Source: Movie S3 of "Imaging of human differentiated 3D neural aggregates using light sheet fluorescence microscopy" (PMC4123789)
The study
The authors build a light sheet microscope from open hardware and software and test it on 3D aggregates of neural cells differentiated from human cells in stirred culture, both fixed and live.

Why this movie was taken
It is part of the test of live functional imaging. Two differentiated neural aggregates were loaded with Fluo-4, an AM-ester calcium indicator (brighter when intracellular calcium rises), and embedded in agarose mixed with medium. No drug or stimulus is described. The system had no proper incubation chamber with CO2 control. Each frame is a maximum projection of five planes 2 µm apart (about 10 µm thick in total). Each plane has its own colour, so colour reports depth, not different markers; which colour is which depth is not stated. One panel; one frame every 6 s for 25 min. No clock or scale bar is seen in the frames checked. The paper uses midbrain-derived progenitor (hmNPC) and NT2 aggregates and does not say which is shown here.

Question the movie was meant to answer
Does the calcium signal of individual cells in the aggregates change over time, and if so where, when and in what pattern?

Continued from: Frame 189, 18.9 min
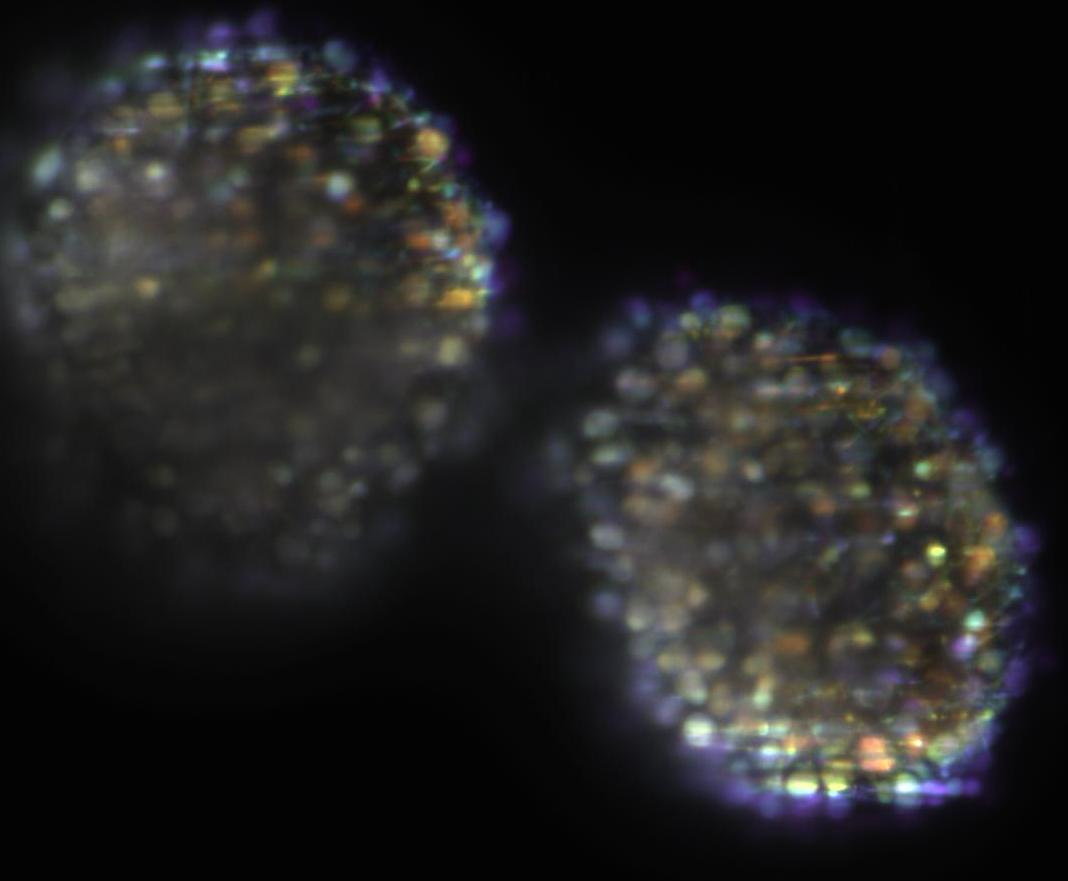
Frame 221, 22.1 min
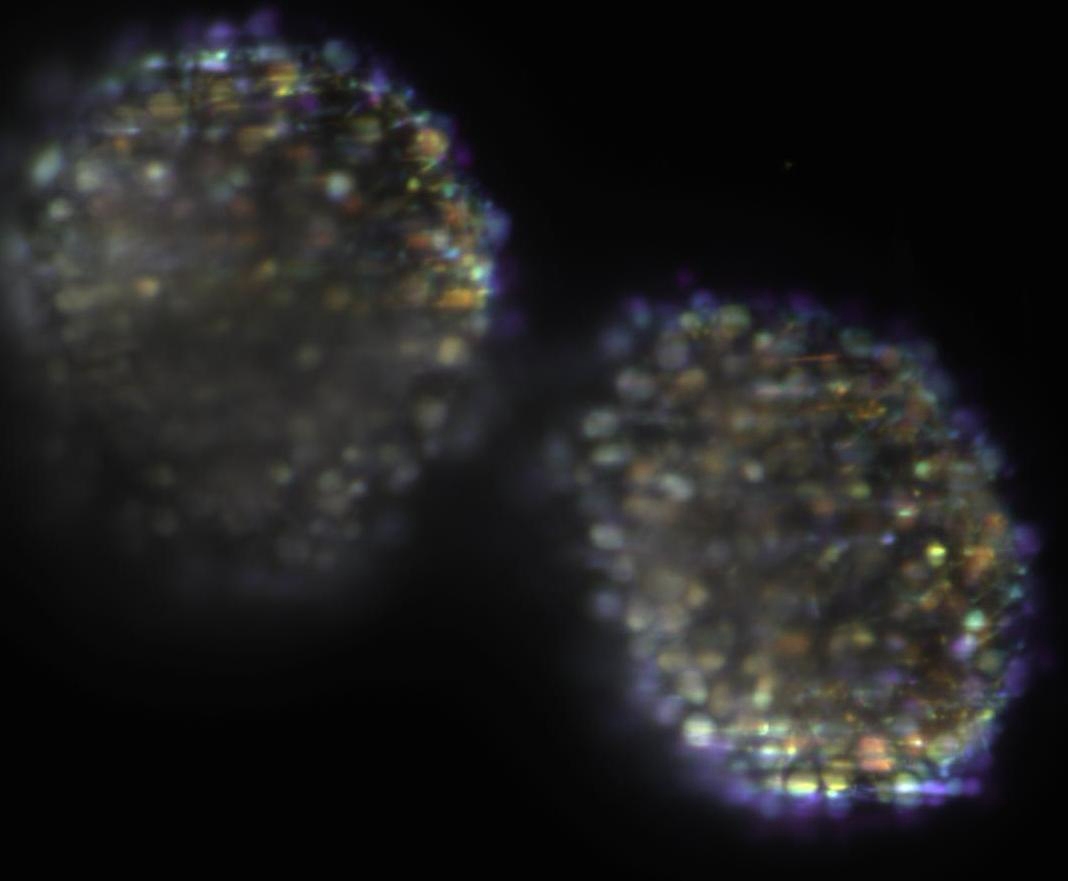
Almost no new calcium transient appears, yet the signal is not constant: about four fifths of the smaller aggregate's somata lose more than 5% in three minutes, typically 8%, and the well-lit part of the larger one loses nearly as much. This smooth loss, shared by cells of very different brightness, fits bleaching or dye export better than many cells clearing calcium together. In the dim half of the larger aggregate most somata still gain slightly, so the two regions remain opposite.

The one clear recovery is at the larger aggregate's far side, where the soma that had begun to brighten at 18.7 min peaks near 18.9 min and drops back by about 20.5 min, a transient of roughly a minute.

A spot inside the side margin of the smaller aggregate, much smaller than a soma, becomes somewhat clearer by about 20.5 min and remains visible. It could be a short stretch of process with raised calcium, a swelling that holds more dye, or a slight shift into the imaged planes.

Cells that stay bright for many minutes fit heavy dye loading or a stable, raised calcium level better than slow transients. Bleaching may hide weak late rises, and brief neuronal spikes would still be missed.

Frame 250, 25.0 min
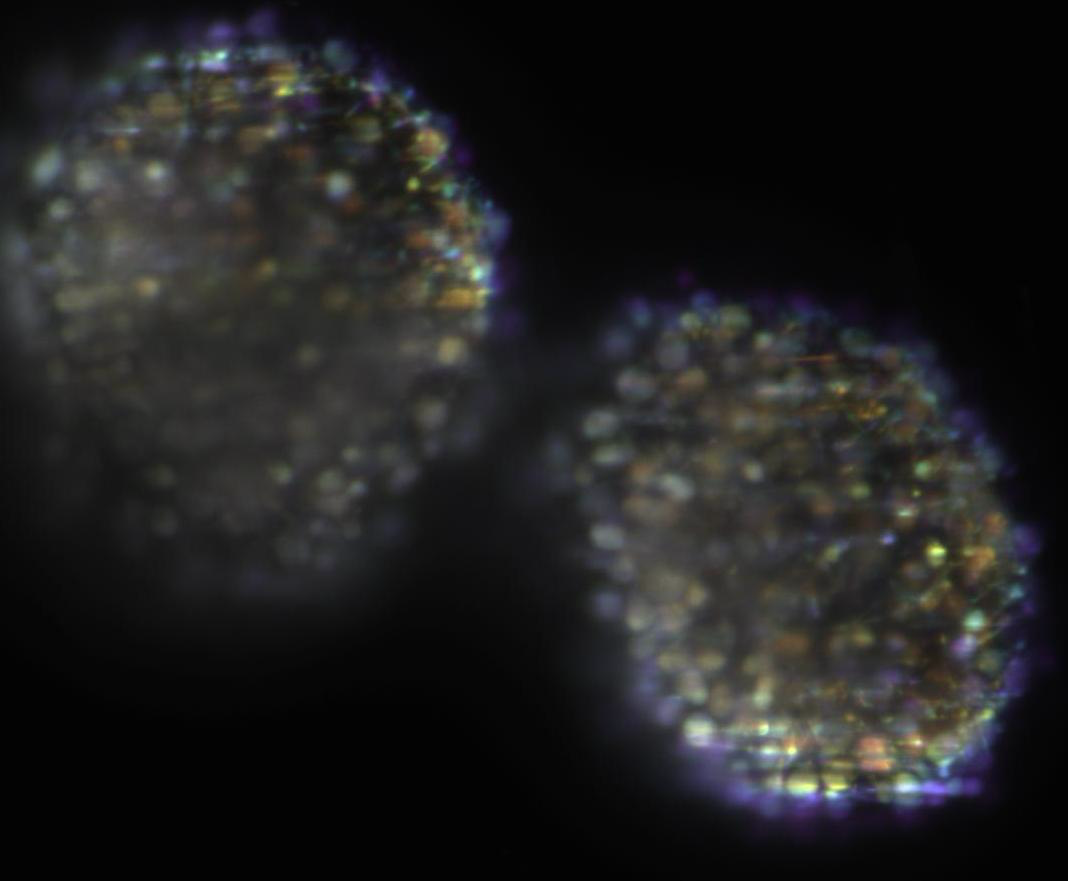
Well-lit cells end the recording without a clear new transient, while somata in the dim half of the larger aggregate are still brightening, by about 6% in the last three minutes. The smaller aggregate fades by only about 3 to 4%, keeping its pattern of bright and dim cells, which fits bleaching or dye export.

Over 25 minutes, most well-lit somata climbed together for the first few minutes, and more than a third of the somata that could be followed showed an abrupt transient about a minute wide, nearly always once. These came at scattered times: around 4 to 5 min at the median in well-lit regions, but after 10 min in the dim half. Neighbours were no closer in time than chance, so no wave or shared burst links them.

One transient per cell, late where the light is weak, is not what a repeatedly active network would give. It fits a response to accumulated light or to slowly rising calcium, though dye loading, depth and handling could vary in the same way. Dye-generated oxygen radicals cause light-dose-dependent damage in other organoids (PMC11567556), and Fluo-4 AM itself induces calcium spikes in some rat neurons (PMC2835761). Cell identity, and any neuronal firing too brief for 6 s sampling, remain unresolved.

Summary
The aggregates are packed human neural cells whose cytosolic calcium reflects a balance between entry or store release and pumping into the ER or out of the cell; Fluo-4 reports that balance, mixed with dye content. From the first minute, signal climbs in most well-lit somata of both aggregates, by about 30% at 6 min. On this shared ramp, single somata show an abrupt transient about a minute wide, then usually relax to a plateau above their starting level. At least 103 of 275 somata did so, nearly all once. Transients were most frequent between 1.6 and 6 min and became rare after 16 min.

After about 6 min, most somata of the smaller aggregate fade steadily, losing about 30% by the end. In the dim half of the larger aggregate, every soma followed instead rises, roughly doubling over 25 min, and its transients come late, after 10 min. Bleaching or dye export alone cannot explain both. No wave or shared burst was seen: neighbouring cells were no closer in time than chance. The ordering by brightness of the region fits a response to accumulated light, but this is not shown directly.

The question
Mostly answered for signals lasting about a minute or longer. Single-cell Fluo-4 signal changes in both aggregates: a slow climb, usually one visible transient where one is seen, then a plateau or fade. Median transient times are about 4.9 min in the smaller aggregate, 4.3 min in the lit part of the larger and 13.3 min in its dim half (nine events). Onsets are scattered among neighbours. The sample barely shifts, so movement explains little. The movie cannot establish absolute calcium, separate every slow change from dye conversion, bleaching or loss, see transients in saturated margin cells, identify cell types, or exclude brief spikes and fast coupling missed at 6 s sampling. Nor does it show that the activity is spontaneous network signalling rather than a response to imaging, dye or handling.

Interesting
1. A rim soma of the larger aggregate, at the outer end of the straight process, fades from the first minute while its neighbours rise, and has lost about a third of its signal by 3.4 min and most of it by 12.4 min. From 16.1 min a bead-like spot brightens where it met the process. Its membrane may have failed and released dye, with the process swelling afterwards. Confidence is moderate for dye loss, low for its cause. A membrane-impermeant death dye and a calcium-insensitive cytosolic dye would test this.

2. Somata in the dim half of the larger aggregate climb throughout and show their transients late. This half begins level with the top of the smaller aggregate and is probably in its shadow. The delay is clear; its cause is not. If light dose sets the timing, halving the light should delay transients in lit cells, and illuminating from the opposite side should advance the dim half. If AM ester is still converting, a longer wait before imaging should remove the climb. Fluo-4 AM alone can induce spikes in rat suprachiasmatic neurons (PMC2835761), so a genetically encoded indicator is a useful control.

3. Fine threads and puncta stand out more at the rims late on as somata fade. They may be neurites retaining signal, beaded processes, or dye in organelles; horizontal streaks may be light-sheet artefacts. Confidence is low. A membrane label, an organelle marker and a genetically encoded cytosolic indicator could distinguish these.

